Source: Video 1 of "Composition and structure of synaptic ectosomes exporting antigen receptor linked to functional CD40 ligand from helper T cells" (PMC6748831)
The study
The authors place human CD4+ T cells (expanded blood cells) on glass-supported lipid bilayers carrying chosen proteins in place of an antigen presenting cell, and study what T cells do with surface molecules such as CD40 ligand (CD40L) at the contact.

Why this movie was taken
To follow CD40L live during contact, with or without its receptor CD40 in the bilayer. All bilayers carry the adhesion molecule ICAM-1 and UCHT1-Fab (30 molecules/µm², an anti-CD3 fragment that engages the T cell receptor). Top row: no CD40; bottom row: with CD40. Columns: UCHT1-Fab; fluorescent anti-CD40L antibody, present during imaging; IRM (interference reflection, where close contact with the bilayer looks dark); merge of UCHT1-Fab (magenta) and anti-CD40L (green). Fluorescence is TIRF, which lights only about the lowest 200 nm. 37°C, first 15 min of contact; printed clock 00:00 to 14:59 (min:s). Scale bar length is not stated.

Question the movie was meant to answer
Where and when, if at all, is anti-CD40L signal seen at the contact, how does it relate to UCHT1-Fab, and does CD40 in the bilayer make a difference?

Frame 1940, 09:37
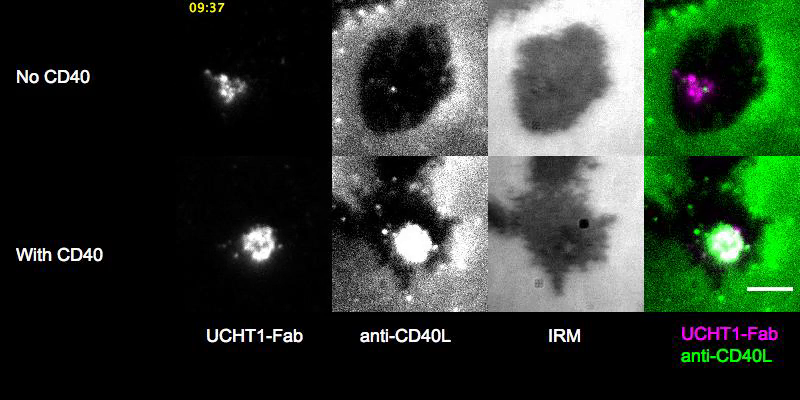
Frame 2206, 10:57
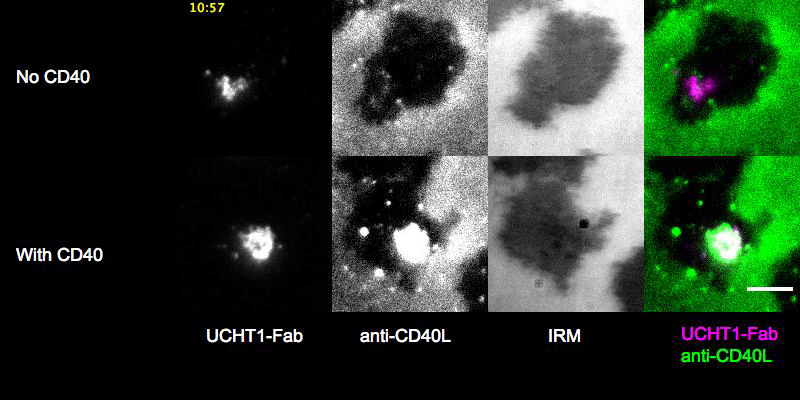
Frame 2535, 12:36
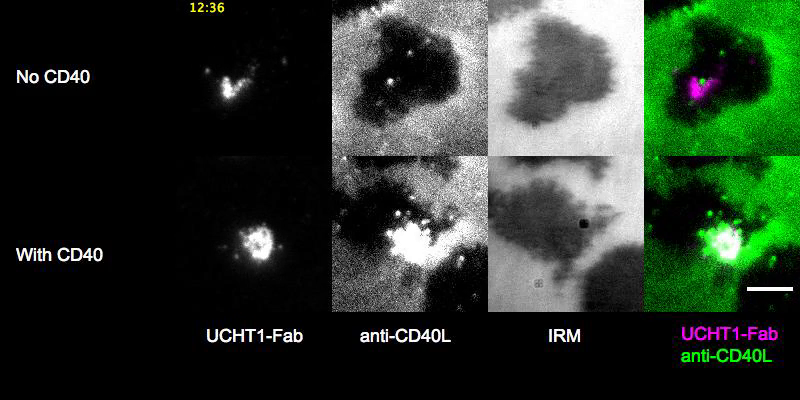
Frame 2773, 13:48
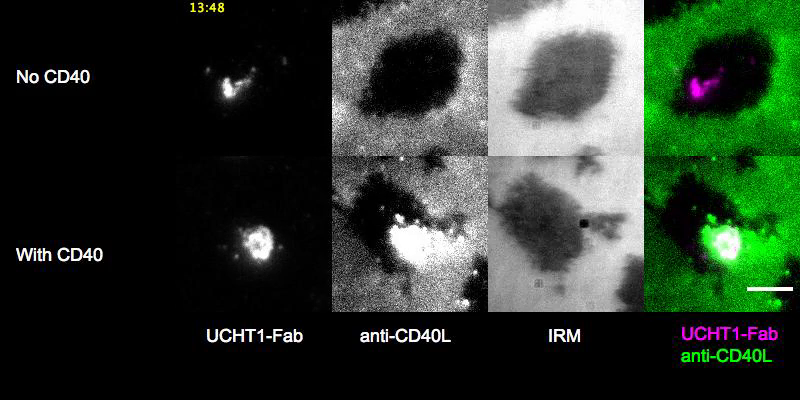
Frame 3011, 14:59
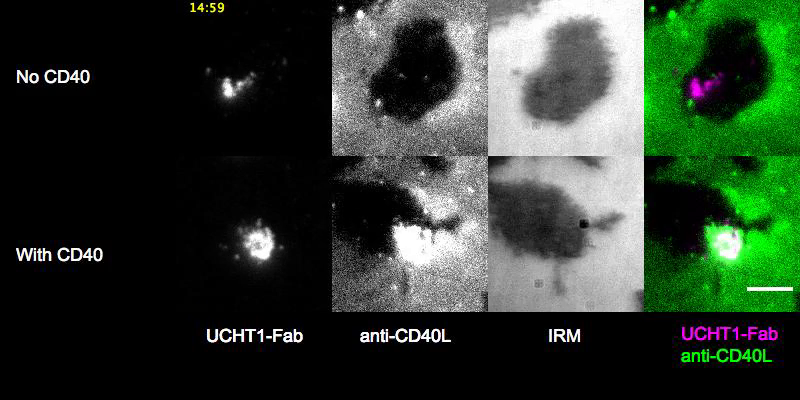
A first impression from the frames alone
The contact shifts off its own CD40L and receptor centre, leaving part of both outside close contact. Frames: the UCHT1-Fab patch hardly moves while the IRM footprint shifts to one side. By 13:48-14:59 a thin rim of UCHT1-Fab and more of the CD40L signal lie beyond close contact. From about 12:36 IRM is no longer darkest under the centre. Known: helper T cells can release receptor- and CD40L-bearing vesicles. Inference: the centre may already be bilayer-bound material, perhaps vesicles, and so no longer tied to the cell. Full detachment is not shown.

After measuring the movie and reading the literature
T cell contact slides off its receptor cluster
In one helper T cell, the close contact pulls back past the edge of a central receptor-ligand cluster that stays in place on the artificial membrane, which looks like the early part of the vesicle deposition the paper already describes, although release itself is not shown.

Two limits come first. The movie cannot tell shed vesicles from membrane still attached to the cell, as there is no membrane dye and the cell never leaves. And a receptor patch that stays still while contact slides off it was seen in 1 of 9 patches measured across three movies.

In that one cell, on the CD40 bilayer, the slide is real. Between frames 1500 and 2700 the contact edge at lower right came from 36-43 pixels to 15-16 pixels from the centre of the UCHT1-Fab patch. The patch moved no more than half a pixel after frame 2400, judged beside a fixed speck. Exposure began near frame 2209-2353, earlier than reported, and reached 7-12% of the Fab area in sampled frames to 2785, then 2-9%. The rim is thin: a stricter cut gives 2-7%. One separate Fab spot ended outside the main footprint and stayed within 1-2 pixels. IRM under the centre did lose its extra darkness, gradually.

The CD40L part of the claim does not hold. That channel is clipped at the patch, and free antibody fills the opened gap. Bright CD40L in open IRM fell to zero at the end.

Other results also count against a strong reading. A dark IRM spot under the exposed Fab spot was there, more weakly, before the Fab arrived, so it does not prove deposited material. In Video 4, 2 of 4 patches became partly exposed, but both moved 10-12 pixels, and one lost three quarters of its area. That one's remnant did then stay after its cell left. In Video 3, 0 of 3 cells exposed their Fab. In the no-CD40 cell the Fab also lagged behind the moving contact, without exposure, so nothing here ties the lag to CD40.

I think this is the start of synapse breaking over a centre that would later be left behind. I infer that receptor-bearing membrane still holds the Fab together, because free Fab should spread. A lifted cell edge or a retraction fibre explains the rim almost as well, and a neighbour cell may have pushed the contact.

The paper already reports the end state: kinapses leave Fab trails, and CD40L trails when CD40 is present, and vesicles with receptor and CD40L remain after cell removal. The passages read do not describe the late shift in Video 1. A later paper shows CD40L stamps on beads and tracks behind cells breaking symmetry. What is left as new is a live, partial view in one cell at about 11-15 minutes.

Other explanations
(a) Still-attached membrane (retraction fibre, lifted edge) over the rim: about 50% for the minutes shown, and compatible with later deposition. FOR: IRM reports only close contact; IRM at the exposed punctum is intermediate (130-150 against 206-218); the patch may be under a lifted edge. AGAINST: Fab does not move with the edge. Not excluded; no membrane dye.
(b) Registration or threshold artefact: about 10% for the rim, under 5% for the retreat. FOR: rim 12% to 2% by threshold; CD40L-to-IRM best shifts of up to 3 px. AGAINST: static dirt, retreat of more than 20 px, isolated exposed punctum.
(c) Free antibody read as exposed CD40L: about 80% for the claimed late CD40L excess. FOR: clipped display, gap level about 190, exposed bright CD40L falling to 0%. AGAINST: 11% near frames 2400-2500, when a dark neighbour also lowered the gap level (114).
(d) A neighbour cell pushing the contact: possible as the trigger; untested.
(e) A general lag of Fab behind the contact, not linked to CD40: likely. In the no-CD40 cell the Fab core moved about 7 px in x while the footprint centre moved about 21 px, with 0% exposed.

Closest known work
Nearest, opened: PMC6748831 (source). Same: cell type, ligands, UCHT1-Fab and CD40L left by kinapses. Differs: CD40L kinapse images are fixed at 90 min and the cell has left. Left as new: only a live, partial view at about 11-15 min in one cell.
PMC9203538 (opened): live CD40L 'synaptic stamp' on beads with the same antibody clone, and vesicular tracks behind cells breaking symmetry; no IRM offset.
PMC7614748 (opened): CTLs shed TCR ectosomes and lose contact where they bud; killer cells, EM.
PMC7049817 (opened): synapse symmetry breaking by about 20 min; in the passages read, no CD40L deposit.
PMC3949170 (Choudhuri 2014): could not be opened; known only through the source.

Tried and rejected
The dark IRM spot as proof of material at the exposed punctum: withdrawn, as a dip of -10.9 is there in frames 1-25. Video 4 as a clean repeat: narrowed, as its patches moved and one shrank. My earlier no-CD40 exposure of 0-13%: replaced by the core patch, 0% exposed in all 8 windows. Footprint area and centroid of the CD40 cell: rejected, neighbours merge into the mask. Single-frame CD40L exposure: too noisy; averages used. Stage drift: excluded by IRM dirt.

